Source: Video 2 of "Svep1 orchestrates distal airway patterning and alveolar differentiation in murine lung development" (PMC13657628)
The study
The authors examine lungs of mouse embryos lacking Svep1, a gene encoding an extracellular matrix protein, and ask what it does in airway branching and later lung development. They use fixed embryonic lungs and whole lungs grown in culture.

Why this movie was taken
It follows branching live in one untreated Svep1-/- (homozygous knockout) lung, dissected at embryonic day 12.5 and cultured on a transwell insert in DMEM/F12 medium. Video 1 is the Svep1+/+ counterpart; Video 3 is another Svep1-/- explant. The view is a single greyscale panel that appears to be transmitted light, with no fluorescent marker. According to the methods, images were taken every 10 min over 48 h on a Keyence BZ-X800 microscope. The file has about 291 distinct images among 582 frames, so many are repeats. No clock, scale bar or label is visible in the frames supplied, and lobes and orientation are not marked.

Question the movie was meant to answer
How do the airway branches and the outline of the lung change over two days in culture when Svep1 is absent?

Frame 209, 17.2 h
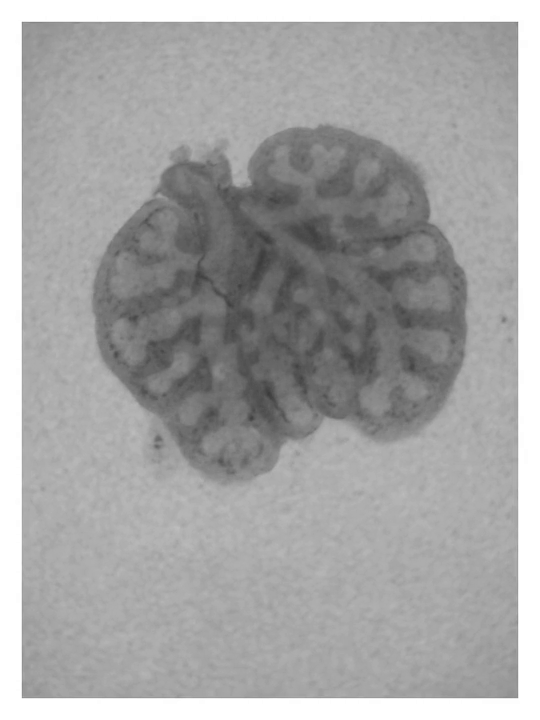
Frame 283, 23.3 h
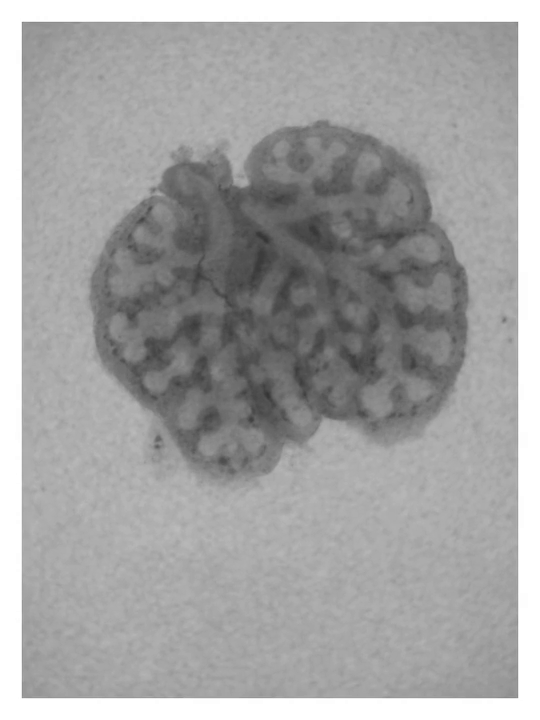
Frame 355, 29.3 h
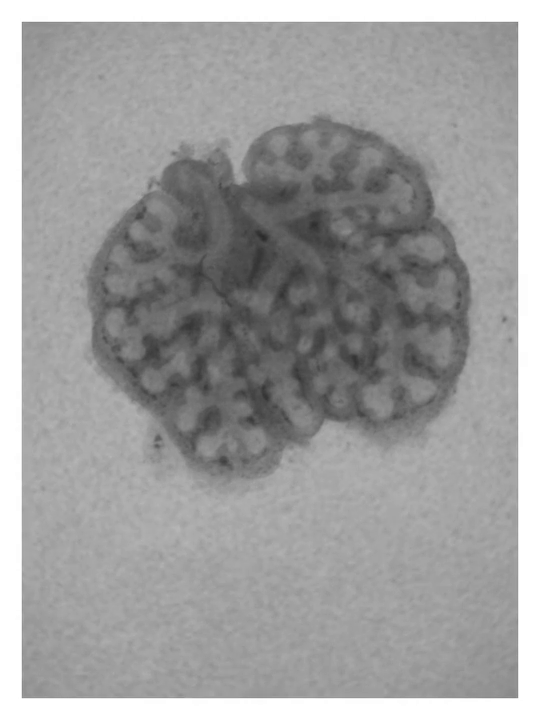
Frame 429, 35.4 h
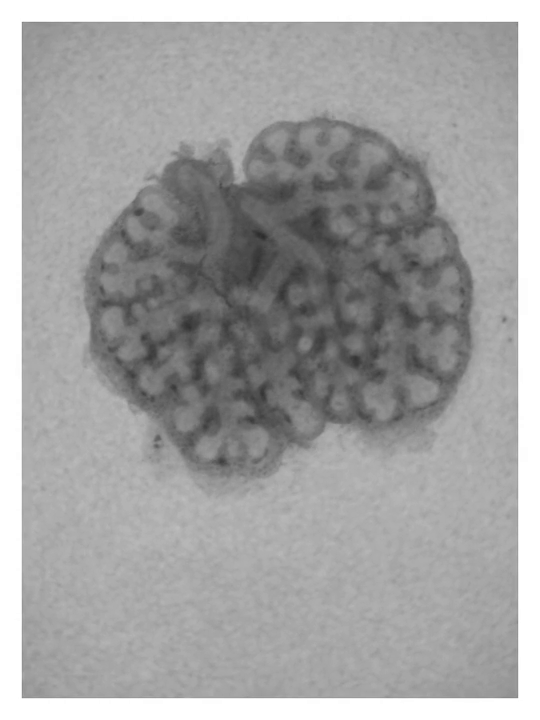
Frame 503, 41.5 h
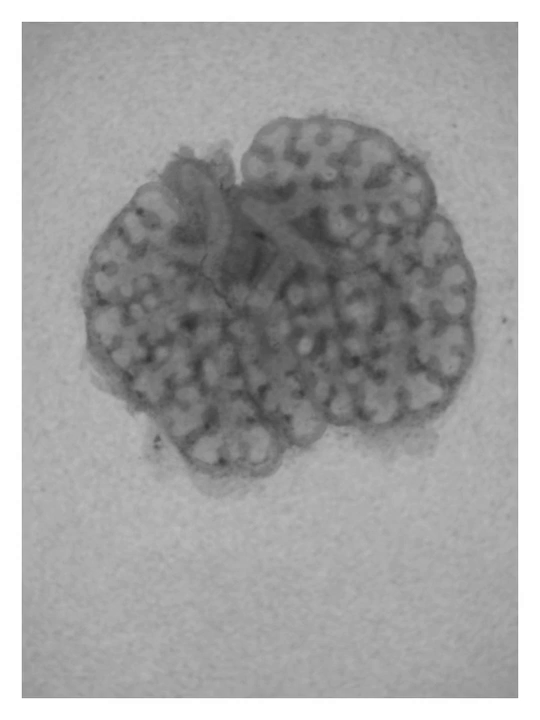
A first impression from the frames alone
Two facing rows of small side buds fill one inter-branch space, the second row about 10 h after the first. Frames: small round buds appear on the caudal side of the first left lateral branch at about 19-23 h. A row of knobs then appears on the facing cranial side of the next branch at about 31-33 h, and by 38 h both are small, closely packed round profiles. Established: domain branching makes ordered rows on chosen faces of a stalk, and neighbouring tips usually keep apart through local SHH/FGF10 and BMP feedback. Inference: late budding into an already occupied strip could mean weakened spacing control without SVEP1, and it lies in the lobe where the authors describe ectopic branching. Wild-type lungs also bud there, so the order and spacing are the novel features, not budding itself.

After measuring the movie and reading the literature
Facing side buds fill one gap between airways
In one cultured mouse lung lacking Svep1, two neighbouring left-lobe airways each sprout two or three small buds into the gap between them, the second airway roughly 6 to 10 hours after the first; one of two untreated normal lungs filmed also fills this gap from both sides, but with a shorter lag, so a special spacing fault is not shown.

The missing evidence comes first. The precise sequence reported, one branch budding and its neighbour answering 6-10 h later, was clearly found in 0 of 4 other movies, including 0 of 2 untreated wild types. No 3D imaging or marker exists for these explants, so cause is untested.

The first reader saw small buds fill the mesenchyme between the first two lateral branches of the left lobe in a Svep1-/- explant. The buds are there, in one gap of one explant. Branch 1 has a large caudal bud by 18 h and a small round one at about 20-22 h. Branch 2 then raises a lateral knob by 28 h and a medial one by 32 h. A placebo run along bud-free mesenchyme gave chance peaks up to 0.32 of tissue range (95th percentile 0.22). The branch 2 knobs end at twice that maximum; the small branch 1 bud never exceeds it and is accepted on shape and persistence. Earlier onset values inside the noise are withdrawn. Each 'row' is two buds, rising to three on branch 1, and a round profile already occupies the medial strip at 13 h. A sharpness step near 31 h may exaggerate the medial knob's arrival.

Two-sided filling is not special to the mutant. It occurs with two or more buds per side in 2 of 3 wild-type-genotype lungs (Video 4 untreated, Video 5 with added SVEP1) and in 1 of 2 knockouts. In untreated Video 4 the lag is about 2-6 h, and in its next gap a lateral bud joins occupied mesenchyme at about 20-26 h, several hours after the first buds on both sides. Knockout Video 3 has single facing buds, nearly together. Spacing is tightest in the main movie (median 0.33 of stalk spacing against 0.40-0.46), which favours the reader, but the second knockout is at 0.43 and the treated wild type's minimum is 0.33. With one hand-measured explant each, genotype cannot be tested.

The source text reports packed and ectopic budding, including from secondary branches, but not this strip in the passages read. None of its figures could be opened. The nearest opened paper, on fixed wild-type right cranial lobes, describes side-branch rows of variable timing that fill space without meeting.

I conclude ordinary, variable side-branching (about 75%), with some profiles possibly end-on dorsal or ventral tips. Weakened spacing control (about 8%) is not excluded. What remains new is a descriptive timing in one explant. Counting buds per face in replicate explants in 3D would decide.

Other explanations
Rivals 1 and 2 can overlap with the main explanation.
1. Weakened spacing control without SVEP1 (about 8%). For: smallest median spacing and longest lag in this explant; source reports more SOX9+ tips per area and ectopic budding. Against: 1 of 2 knockouts is neither tight nor staggered (Video 3: 0.43, lag about 0-2 h); Video 5 minimum is 0.33 in lungs given extra SVEP1; source reports no change in Shh or Bmp4 at E14.5-E18.5. Untested: replicates, gene expression.
2. Dorsal or ventral branches coming into view or focus (about 25% that this accounts for at least one profile). For: single projected plane, sharpness step near 31 h, orphan round profile at 13 h, end-on rings in Video 4. Against: both L2 knobs grow from the L2 outline. Needs 3D imaging, which cannot be run.
3. Noise, compression or splice (under 5% for the L2 knobs, about 10% for the small L1 bud). For: onset values lie inside the placebo range. Against: late L2 prominence 0.67 is twice the placebo maximum; bumps persist over 15 h.

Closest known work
Nearest: PMC3402475 (Blanc 2012; opened). Same: wild-type side-branches in rows from different parents, variable position and sprouting time, space filled, buds never meet. Differs: fixed embryos, right cranial lobe, no lag between facing branches measured. Left as new: only the descriptive timing of one gap in one knockout explant.
PMC13657628 (source; opened): same explant, ectopic and packed budding in general, not this strip.
PMC3353953 (opened): FGF10 diffusion model of a self-avoiding, space-filling tree; no Svep1 or facing rows.
PMC3280966 (opened): FGF10-SHH model of lateral branching and bifurcation; no facing rows.
Not opened, search abstracts only: PMC13015280 (TGF-beta and branch spacing in chicken lung), PMC4448276 (kidney branch self-avoidance).

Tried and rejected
Tracked ring-isolation score: tracks wandered before buds existed, two L2 tracks merged, output cut. Fixed-line kymographs outside the main movie: confounded by expansion; an apparent 27 h onset of a Video 4 L2 bud was a line-crossing effect and was dropped. First-crossing onsets in a check were replaced after the placebo test. Video 5 as a close match for the lag was weakened: its medial L2 peak jumps between positions from 26 to 34 h, and a broad bright region is there earlier. Video 1's next gap: L3 bud at 12-15 h, L2 swelling opposite at 27-30 h, but the swelling lies on the L2 axis, so it was not counted as a facing bud. Spacing uses hand-picked points and has no replicate.

